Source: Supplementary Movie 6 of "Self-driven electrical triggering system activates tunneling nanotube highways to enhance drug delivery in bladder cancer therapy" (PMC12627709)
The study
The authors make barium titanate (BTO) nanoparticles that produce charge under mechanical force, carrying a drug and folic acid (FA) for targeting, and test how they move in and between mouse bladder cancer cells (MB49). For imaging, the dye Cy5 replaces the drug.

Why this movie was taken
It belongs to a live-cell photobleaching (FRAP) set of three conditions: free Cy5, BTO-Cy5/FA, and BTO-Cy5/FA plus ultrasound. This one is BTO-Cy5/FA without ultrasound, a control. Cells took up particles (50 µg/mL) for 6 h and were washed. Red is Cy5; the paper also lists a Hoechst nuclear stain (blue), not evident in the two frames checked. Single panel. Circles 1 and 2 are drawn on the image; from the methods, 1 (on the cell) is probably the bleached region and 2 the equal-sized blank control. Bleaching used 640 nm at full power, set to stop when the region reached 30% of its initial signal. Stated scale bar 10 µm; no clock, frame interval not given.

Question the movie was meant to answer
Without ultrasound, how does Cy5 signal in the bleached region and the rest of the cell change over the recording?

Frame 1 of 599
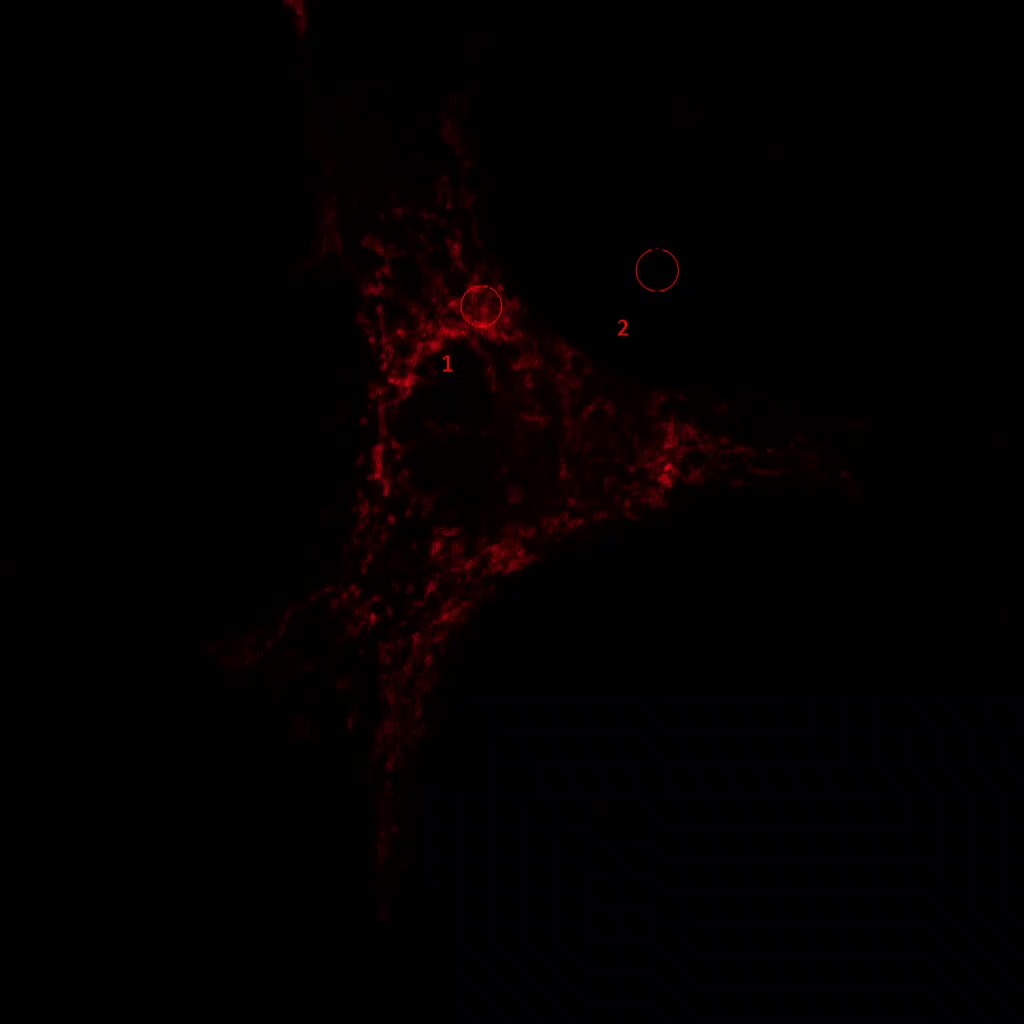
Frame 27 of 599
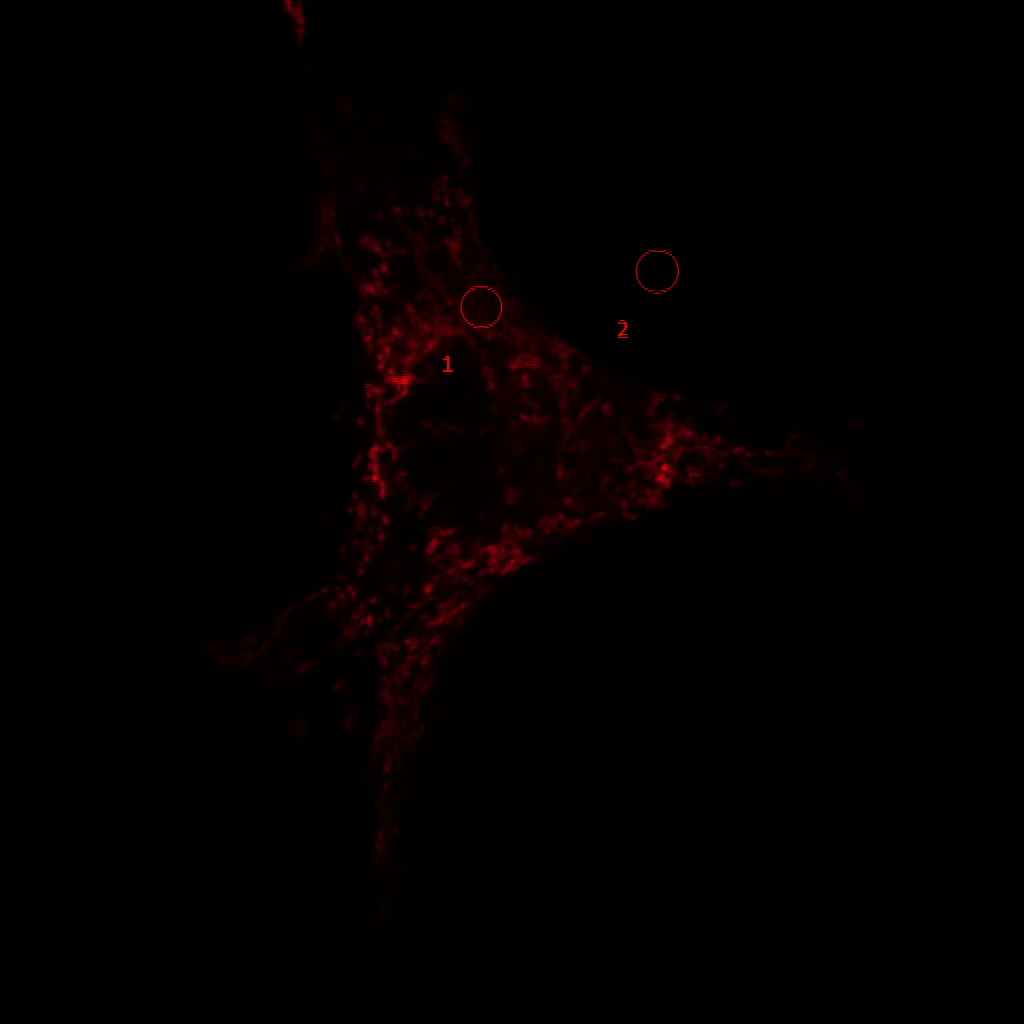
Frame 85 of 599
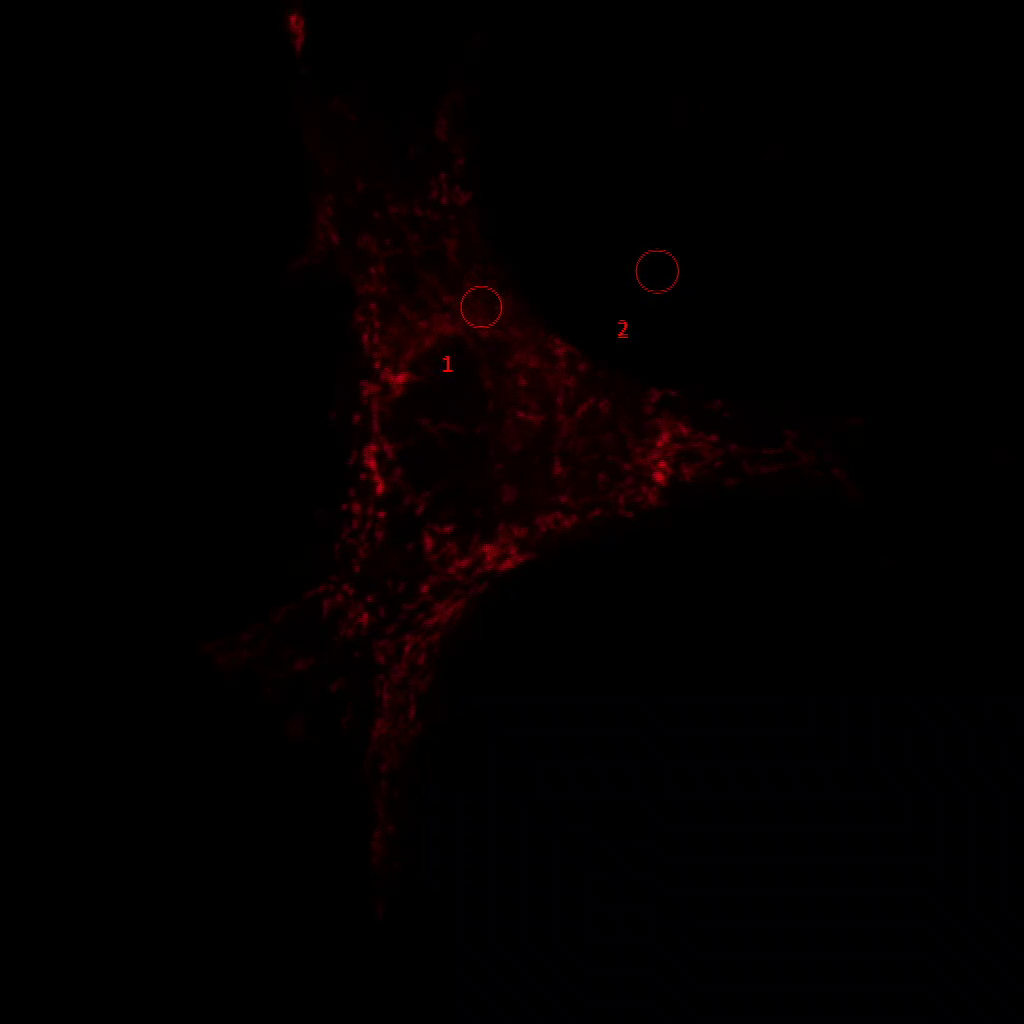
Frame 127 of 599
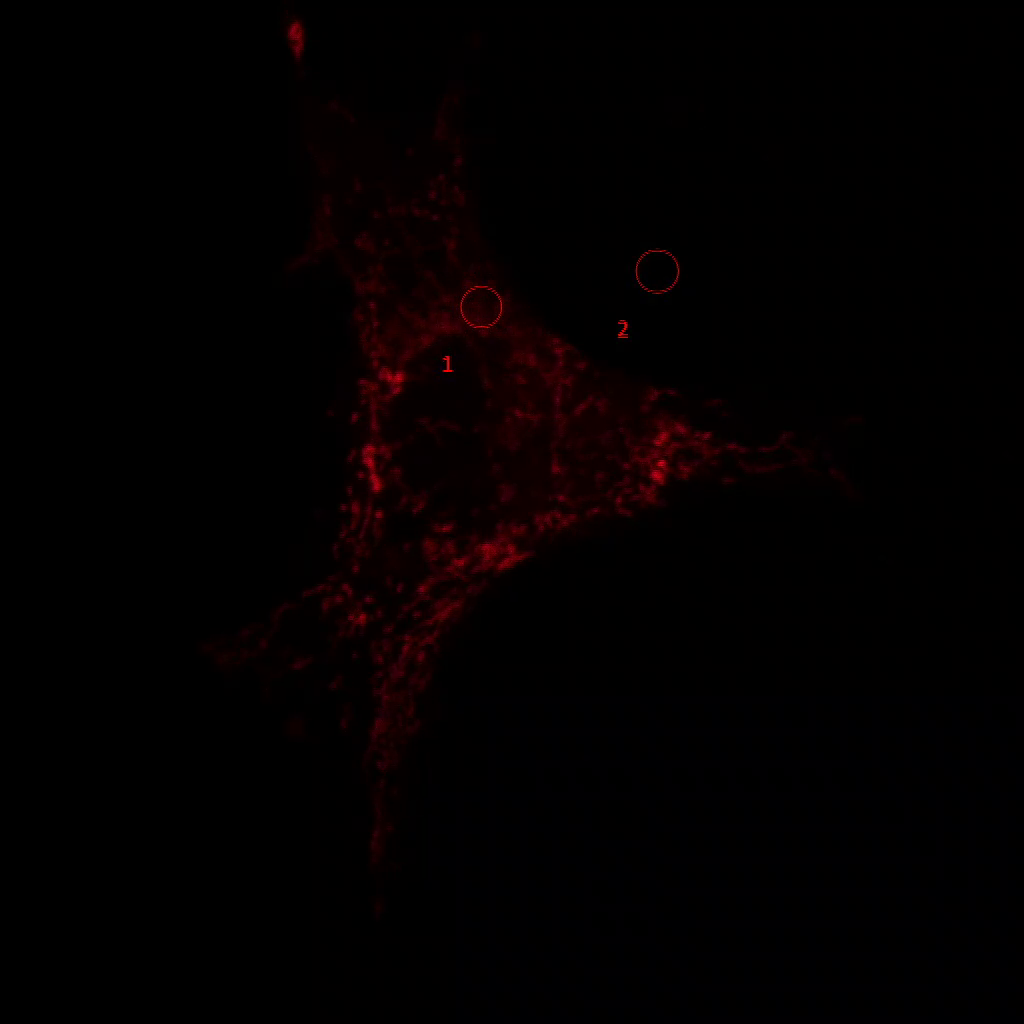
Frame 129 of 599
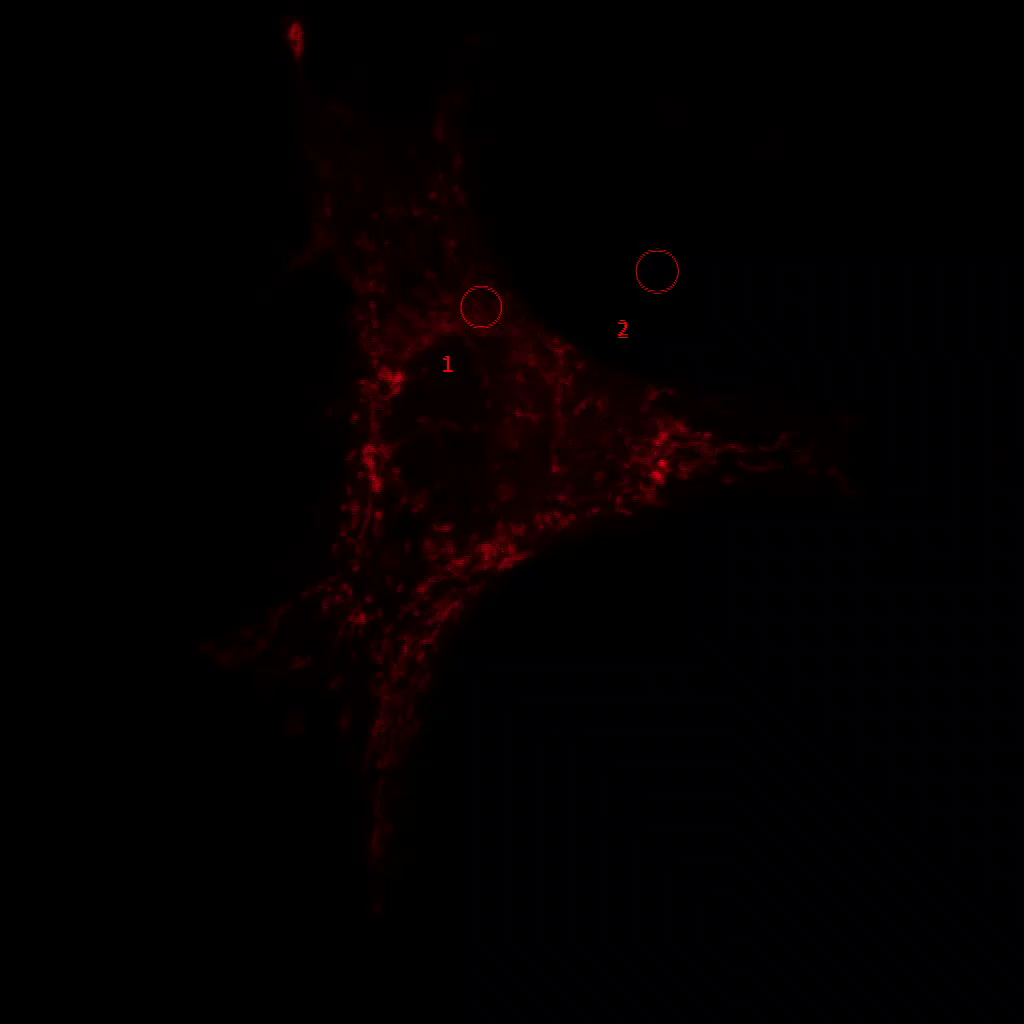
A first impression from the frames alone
Organelles outside the bleached circle brighten, then lose their grains, in a front that outlasts the bleach. Seen in frames: by frames 18-35 the bright grains well outside the circle have become haze, while grains at the far nuclear edge and process bases stay bright. The notes measure a brightening of about a fifth before each loss, and a front at about three circle radii at frame 27 and five near frame 50, after the circle's own loss ended near frame 26. It then slows. Established: concentrated cationic dye released from mitochondria can unquench and brighten briefly, and photosensitised organelles can fail under strong light. Inference: loaded organelles are failing one after another, through a relay (reactive oxygen, permeability transition) or because scattered light gives neighbours a smaller, later-acting dose. The order of brightening then dimming, and the continuation after the bleach, argue against simple stray-light bleaching. If so, the FRAP pulse itself changes the pool whose mobility it measures. Drainage of mobile dye into the patch explains the dimming but not the first brightening.

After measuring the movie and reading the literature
Bleaching spot sets off spreading organelle dye release
In two of two cells loaded with dye-carrying particles, bleaching one small spot was followed by grain-like organelles further and further away losing their dye, mostly after a brief brightening, but the cause has not been tested.

What could not be tested comes first. No marker of mitochondria, membrane potential or reactive oxygen was imaged, and there are no fixed cells or dose series. The cause is therefore inference; what follows is what the pixels show.

In this control FRAP movie the circle falls to 0.27 by frame 24 and refills to 0.80. Around it, grain-like organelles lose their dye in order of distance. Within six radii 66 of 97 tiles lose a quarter of their grain by frame 126, and distance predicts when (rho 0.77; 176 sham centres never exceed 0.34). The loss outlasts the bleach: 53 of 66 losses come after frame 27 and 39 after frame 45, which allows for doubt about when the laser stopped. Grains dim while gaps between them brighten, so dye is redistributed.

The front occurs in 2 of 2 particle-loaded cells and 0 of 1 free-dye cell. In Movie 7, with ultrasound, 31 of 31 near tiles lose grain (rho 0.89); in Movie 5, 0 of 20 do. The free-dye cell is dimmer and was bleached more briefly, so cargo, loading and dose are not separated. Movie 7's circle was still falling during the loss, so continuation after the bleach rests on one cell.

Brightening before loss is real but not specific: 54 of 66 lost tiles brightened, and so did 31 of 31 unlost ones. Some rings show none. Dye taken up by healthy neighbours may therefore explain part of it. Local gains exceed losses, which suggests unquenching, although late rises in the free-dye cell show that other changes also lift the signal.

The best explanation is photodamage with dye release (0.75). PMC8161535 describes the same brighten-then-lose course in phototoxic mitochondria, and PMC2813265 treats waves after a laser flash. A true relay is less sure (0.35): the time law does not decide, nor does path distance. One result favours spread through cytoplasm: in Movie 7 the rise at 9-13 radii is 34-37% in the arm but 3-7% beyond the nucleus, though the two sides may differ in loading.

The paper does not report the front. Fig. 5n shows the haze in stills and plots only the circle, and the text reads decay and recovery as particle transport. Here the circle refills while grain contrast just outside stays near 0.37, so the recovering signal looks like diffuse dye (inference). The kind of event is known; what is new is finding it in these two recordings used as transport evidence. Fixed cells, a lower dose and a potential dye would test it.

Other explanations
1. Graded stray light with delayed failure. For: r ~ (t-4)^0.41, near the 0.5 expected for threshold dose under 1/r^2 light; in Movie 7 all losses fall while the circle is still dropping. Against: needs latency here; lopsided spread in Movie 7, though the two sides may differ in loading and thickness. 0.35.
2. Released dye diffuses and is taken up by still-charged neighbours. For: unlost tiles brighten too (31 of 31 within 6R, 105 of 124 within 12R); square-root-like timing. Against: gains exceed losses; a pulse of about 1.4 persists 5R to 12R in Movie 7, though that arm thins. It does not by itself make grains fail. 0.5 as a contributor to the brightening, 0.15 as the whole cause.
3. Plain bleaching or drainage into the spot (FLIP-like). For: Movie 7's later dimming of grains and gaps together, with total signal down to 0.83 by frame 161. Against: predicts no rise; here gaps rise as grains fall. 0.07 as the whole cause in this movie.
4. Focus, codec or display artefact. For: a keyframe jump exists, and late rises occur in the free-dye cell. Against: shams max 0.34 versus 0.77; events precede frame 128. 0.03.
5. Imaging light alone. For: late whole-cell fade. Against: early loss is centred on the circle; 0 of 20 near tiles lost in Movie 5. 0.03.

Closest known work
Nearest: PMC8161535 (opened). MitoTracker Red-stained mitochondria brighten in the first tens of frames then lose signal, attributed to release of aggregated cationic dye on phototoxic depolarisation. Same sequence; no local spot, outward front or FRAP in the passages read.
PMC2813265 (opened): depolarisation waves after a local laser flash in cardiomyocytes, modelled as a superoxide relay. Same spreading; different cell, dye, and reversible oscillations.
PMC3587568 (opened): TMRM moving between quenched and unquenched compartments, with whole-cell brightening and waves; not set off by a bleach spot.
PMC9146742 (opened): photon-stress pore opening; no spatial front in the passages read.
PMC6160719 (opened): focal phototoxic bleaching depolarises axonal mitochondria; no spread beyond the region in the passages read.
PMC13486756 (opened): carrier-delivered Cy5-siRNA colocalises with mitochondria and lowers their potential; no light wave.
PMC11853634 (search hit only).
Left as new: an outward front of grain loss seen in two Cy5-particle FRAP recordings that were used as evidence of transport.

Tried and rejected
- Time law to separate relay from diffusion or dose: Movie 7 peak timing fits a line (rms 1.32R) and a square-root law (1.18R) about equally; exponent 0.91. Undecided.
- Path distance round the nucleus: no better than straight distance, both movies.
- Brightening as a marker of coming loss: not specific; unlost tiles brighten as often. In Movie 7 only 17 of 31 near tiles gained >10% mean before loss (27 of 31 in grain).
- Fixing the bleach end from 1.2 s per frame: rejected, it would put Movie 7's end near frame 242 but its circle recovers from about frame 158. Later cut-offs were counted instead.
- Freed dye filling the nucleus: not seen, 0.98-1.03.
- First ring script ran out of memory, redone. Lysosome photo-release search gave nothing close.

